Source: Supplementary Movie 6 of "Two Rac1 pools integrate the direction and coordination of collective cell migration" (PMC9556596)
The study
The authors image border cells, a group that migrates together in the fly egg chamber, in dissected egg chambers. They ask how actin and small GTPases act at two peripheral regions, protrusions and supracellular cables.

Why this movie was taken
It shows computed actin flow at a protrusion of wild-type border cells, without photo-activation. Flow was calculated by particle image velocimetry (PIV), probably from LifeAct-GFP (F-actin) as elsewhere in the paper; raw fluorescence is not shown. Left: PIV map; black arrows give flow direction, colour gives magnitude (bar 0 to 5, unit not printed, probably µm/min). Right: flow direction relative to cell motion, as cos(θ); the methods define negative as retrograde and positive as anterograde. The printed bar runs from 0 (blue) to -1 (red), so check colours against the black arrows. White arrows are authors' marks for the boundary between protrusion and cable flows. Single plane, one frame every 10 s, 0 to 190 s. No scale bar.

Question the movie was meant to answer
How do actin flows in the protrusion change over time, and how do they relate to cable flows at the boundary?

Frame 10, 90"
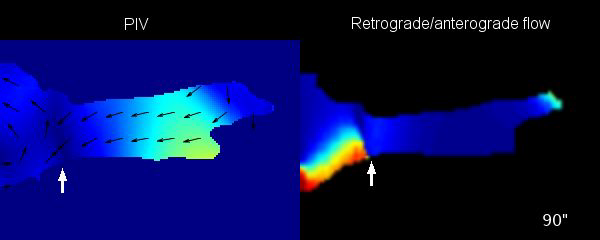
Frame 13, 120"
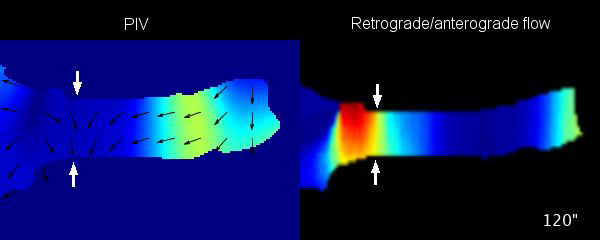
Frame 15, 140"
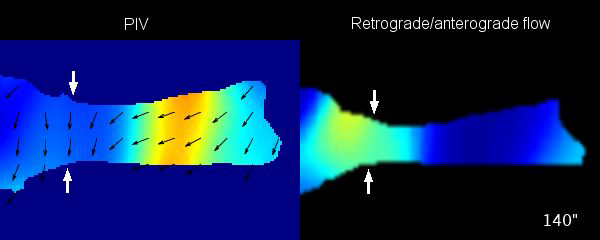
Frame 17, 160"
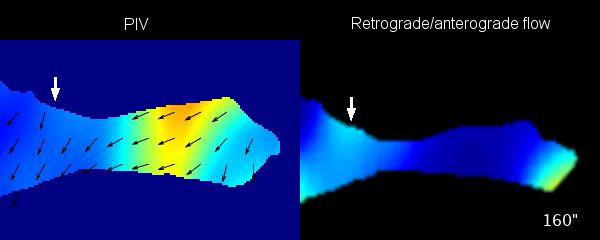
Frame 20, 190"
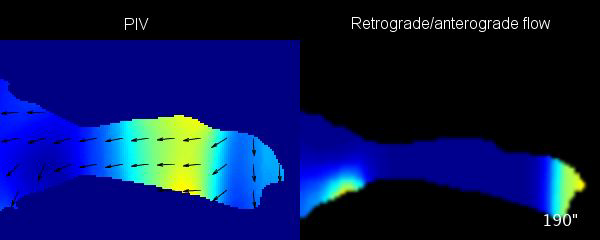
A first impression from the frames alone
The faster retrograde flank is the one whose front retracts, and the sides swap. Seen: at 70-90" the fastest retrograde flow lies on flank B (the flank that alone keeps its mark at 80-90"), and the distal corner there draws back while the slower flank A extends a narrow tip. At 140-170" the pattern is mirrored: flow is fastest on flank A, whose distal corner retracts while the front on flank B advances. The notes describe each half but not the swap. Established in growth cones: slower retrograde flow often accompanies edge advance, attributed to actin anchorage. Inference: anchorage or contractility may alternate between the two sides of one protrusion and steer its tip. One swap in one protrusion cannot establish alternation.

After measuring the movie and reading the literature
Actin flow swaps sides without steering the tip
In fly border-cell protrusions the faster actin flow moves from one side to the other within minutes (5 of 5 protrusions measured), but in none of the five was the faster side reliably the side whose front was pulling back.

The test went against the proposed rule. A leading border-cell protrusion carries actin rearward, and the first reader proposed that the faster flank is the one whose front retracts, with anchorage or contractility alternating sides to steer the tip. Across the five protrusions I could measure, flank speed difference was unrelated to edge-velocity difference (r from -0.08 to 0.09), and the faster flank was the retracting one in only 6-8 of 20-21 frames.

The swap itself is in the map. The lower flank is faster at 70-110" (by up to 0.64 µm/min) and the upper at 150-180" (by up to 0.59), with the same signs in other distal windows. Two edge episodes also match the description: the lower corner falls back 27 px at 60-90" while the upper advances 25 px, and the upper withdraws 17 px at 110-150". Between and after these the rule breaks: the lower front advances 54 px at 90-120" with its flank still faster or equal, and at the peak of upper-flank speed both fronts are nearly still.

In this protrusion the difference follows which side is shorter (r = 0.82, post hoc), with flow lagging edge changes, which is not the order steering would predict. That link did not repeat in the other four; EGFR-DN came nearest (r = 0.65, p 0.12). Wild-type Movie 1 swaps more strongly (-1.04 to +1.40), yet at 170-200" its faster flank has the more advanced front. Its flank series resembles the main one at a 3-4 frame offset, but outlines and speeds do not match there, so I count it as a separate recording.

What is seen: side-to-side swaps of flow in 5 of 5 measured protrusions, only two of them wild type and three genetically or optically perturbed. What is untested: why. There is no adhesion signal; the paper's own pooled data show no relation of flow speed to myosin. The maps are smoothed by a 1.2 µm and 10 s Gaussian and extrapolated to the outline, across a shaft inferred to be about 4 µm wide, and the shaft drifts sideways by 26 px. Artefact therefore remains possible for part of the swap, more so in weak-flow Movie 5.

I found no flank analysis in the paper passages and figures opened. The nearest opened paper already notes that advance and retrograde flow are inversely related in some cases and not others (PMC2535565). What remains is modest: retrograde flow in a border-cell protrusion can shift sides within minutes, with no demonstrated role in steering.

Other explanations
1. Alternating anchorage or contractility steers the tip (first reader), about 5%. For: the 60-90" and 110-150" episodes. Against: 0 of 5 protrusions show the velocity link; flow lags the edge rather than leads it. The mechanism itself is untested.
2. Smoothing or extrapolation artefact as the whole story, about 15%. For: Gaussian sigma 1.2 µm and temporal sigma 10 s interpolate vectors to the outline; the shaft is about 4 µm wide at the inferred scale with 2-3 arrow rows; the mask edge is extrapolated; swaps are also frequent in weak-flow Movie 5 (5 sign changes), as noise would give. Against: signs last 4-5 frames and flank differences reach above 1 µm/min in Movie 1. Part of the lag may be smoothing.
3. Sideways swing, drift or focal change, about 10%. For: shaft centre moves y = 126 to 152 px between 90" and 190", so part of the tip's shift is whole-shaft motion. Against: a downward swing about the base should make the lower flank more rearward, opposite to 150-180" (inference). Focus is untestable in one plane.

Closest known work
Nearest opened: PMC2535565 (keyword passages), flow and edge in spreading cells; its introduction states that an inverse relation between cell advance and retrograde flow was found in some cases but not others. Same question; differs in cultured cells on adhesive substrate and no side swapping. PMC6225807 (opened in passages): model of growth-cone turning with slower flow and more protrusion on one side; cue-driven, not alternating. PMC5705165 (opened in passages): model in which the side nearer to myosin is pulled in faster and the cell turns; steady rotation, no swap. PMC4398973 (abstract only): retrograde flow in colliding fly hemocytes. PMC9556596 (source): same data, no flank analysis found. Left as new: only a measured side-to-side swap of flow within single border-cell protrusions.

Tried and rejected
First masks failed on marks or green pixels; their numbers were discarded. Zero-lag edge-velocity link: rejected in 5 of 5. Post hoc front-position link: not repeated in 4 of 4. Raw LifeAct front in Movie 1 instead of PIV outline: r = 0.24, shift p 0.44. Is Movie 1 the same recording? Worrying sign: at offsets of 3-4 frames flank differences correlate 0.76-0.83 and front differences 0.64-0.44 (best of 11 offsets). At those offsets front outlines do not match (mean r 0.12, -0.01; misfit 1.0-1.1 µm vs 0.4-0.6 between consecutive frames) and speeds do not match (r 0.17, -0.20), so I treat them as different recordings; inferred scales make this strong but not absolute. That offset similarity is unexplained. Movies 4, 5, 7: fronts are blunt or the shaft broad, so upper/lower front assignment is rougher. Arrow angles were fragmentary; speeds are total, not longitudinal, in all movies. The EGFR-DN crop is from a whole-cluster map at low resolution.

